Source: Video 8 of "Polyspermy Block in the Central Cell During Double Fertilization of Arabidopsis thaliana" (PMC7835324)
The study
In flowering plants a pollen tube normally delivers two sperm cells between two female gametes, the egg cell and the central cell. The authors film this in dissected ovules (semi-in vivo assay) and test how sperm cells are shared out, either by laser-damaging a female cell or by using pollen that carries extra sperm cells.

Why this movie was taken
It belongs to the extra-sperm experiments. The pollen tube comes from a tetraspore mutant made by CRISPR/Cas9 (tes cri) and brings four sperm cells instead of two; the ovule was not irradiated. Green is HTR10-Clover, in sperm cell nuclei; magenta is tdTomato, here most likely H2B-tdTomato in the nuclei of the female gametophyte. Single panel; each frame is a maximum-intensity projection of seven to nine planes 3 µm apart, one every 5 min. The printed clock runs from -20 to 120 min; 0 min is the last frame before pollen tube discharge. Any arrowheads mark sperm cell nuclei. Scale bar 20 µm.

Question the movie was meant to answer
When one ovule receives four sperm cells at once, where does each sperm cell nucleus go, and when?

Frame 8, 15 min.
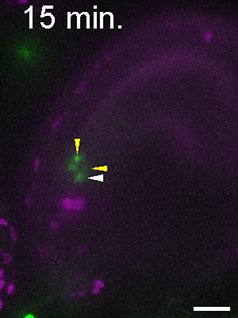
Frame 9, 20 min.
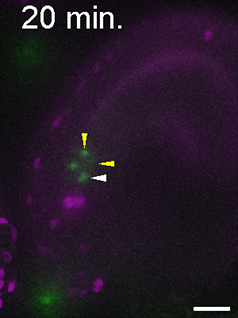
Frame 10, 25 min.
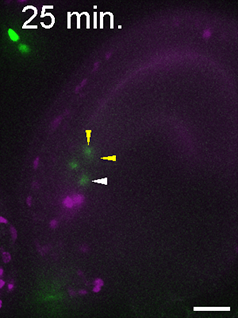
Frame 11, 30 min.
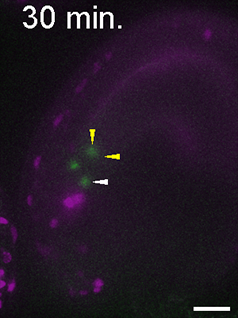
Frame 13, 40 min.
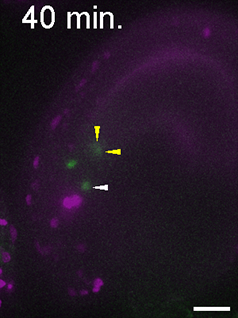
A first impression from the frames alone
One sperm nucleus waits about half an hour, then travels to the deep site alone. Frames: after the cluster opens at 15 min, this nucleus stays compact and nearly still while its neighbours move apart. It sets off between about 45 and 50 min and reaches the deep haze by about 75 min. Knowledge: in normal Arabidopsis fertilization sperm nuclei start moving shortly after plasmogamy, carried by gamete actin. Inference: the central cell may still accept a sperm cell well after its first fusion, so any block there is weak or temporary. An alternative is early fusion with delayed capture of the nucleus by actin.

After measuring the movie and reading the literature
A late sperm nucleus joins the central cell
In one plant ovule that received four sperm cells at once, one sperm nucleus stayed near its landing point for about half an hour and then moved on its own to the place where the earlier ones had gone, an event the source paper already shows, names and plots.

What cannot be tested comes first. The movie labels nuclei only, so neither membrane fusion nor actin capture can be timed. The movement below is seen, in one nucleus of one ovule; its cause is inferred.

A pollen tube delivered four sperm cells. By 20 min three green nuclei can be fitted cleanly; the fourth is a faint residual beside the authors' second yellow arrowhead. One nucleus heads inward at once and spreads into a haze. Another drifts toward the egg side. The flank nucleus does neither. It moves less than 1 µm per frame from 20 to 35 min, creeps about 1.6 µm per frame to 45 min, then jumps 3.8 µm at 45-50 min and has covered 11.7 µm by 75 min. The jump survives a second drift correction against a nearby nucleus. A two-component fit follows it into the haze, 16.5 µm away at 40 min, 3.8 at 75 and 1.0 at 90; from 95 min one component is enough. The observation is confirmed, with the merger somewhat later than stated and seen only in projection.

The other movies limit any wider claim. In Video 7, the other four-sperm film, neither of two leftover nuclei leaves by 110 min. Video 5 shows a late second nucleus reaching the first, but started at an unknown time after discharge. The timed wait repeats in none of five movies.

The best explanation, at about 65%, is late polyspermy: an unfused sperm cell fused with the already fertilized central cell at roughly 40-50 min. The authors use the start of movement as their sign of fusion. The waiting nucleus stays compact and bright until departure, but that is weak evidence. Sperm chromatin also stays condensed when migration is blocked, the egg-side nucleus stayed compact while moving, and one unfused nucleus in Video 7 is broad and dim. Early fusion with late capture remains possible, at about one in four. One ovule cannot tell a weak block from a temporary one.

None of this is new. Figure 3B shows this ovule, marks this nucleus with a yellow arrowhead, and says it moved behind the other two; Figure 3C plots third sperm at 35-40 and 55-60 min. The text reports four extra nuclei entering 20-60 min after the first and concludes that the block is incomplete. The supplementary pictures could not be opened, only their legends. What I did not find there is the caveat that movement may lag fusion, which this movie cannot test. Interest is low.

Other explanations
1) Early fusion at 10-15 min with delayed actin capture: about 25%. For: migration is actin dependent and condensed chromatin persists without it; W creeps before leaving. Against: two neighbours in the same ovule moved at once, and the F-actin aster forms around the sperm nucleus on entry into the central cell. Not excluded.
2) Projection overlap only: about 4%. For: no 3D data. Against: directed path, separation shrinking to 1.0 µm at 90 min and a single component afterwards.
3) Drift, focus or identity swap: about 2%. Against: two drift corrections agree; W is isolated and tracked continuously from 20 to 60 min.
4) Passive carriage of an unfused cell: about 4%. Against: W's 45-50 min jump is not shared by T or M, and the tracked unfused nucleus of Video 7 stays put.

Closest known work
Nearest: PMC7835324 (opened): same movie, event, timing and conclusion. Nothing in the observation is left as new; only the exact track and the merger time are added.
PMC4221737 (opened at passages): F-actin moves the sperm nucleus in the central cell and chromatin stays condensed when migration fails; no late extra sperm in those passages.
PMC7616914 (opened at passages): review saying the central cell has no or a less strict block than the egg; no live timing.
PMC9953686 (opened at passages): GCS1/HAP2 is required for membrane fusion; no late fusion in the passages returned.
PMC5647324 and PMC7004562 (search abstracts only): polyspermy-derived triploids; the second is egg-selective, a different event.

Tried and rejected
Drift as cause of the jump: rejected with two corrections. Compactness and brightness as a test of unfused versus fused: separates W from T, but not decisive (condensed chromatin without migration; M and the broad unfused nucleus of Video 7 are counterexamples). Deep-site brightness as proof of arrival (disc mean 13.9 at 40 min to 18.0 at 75 min): the disc takes in W before any merger, so not used; replaced by the one- versus two-component fit. Separate tracking of the fourth nucleus: failed after 25 min.

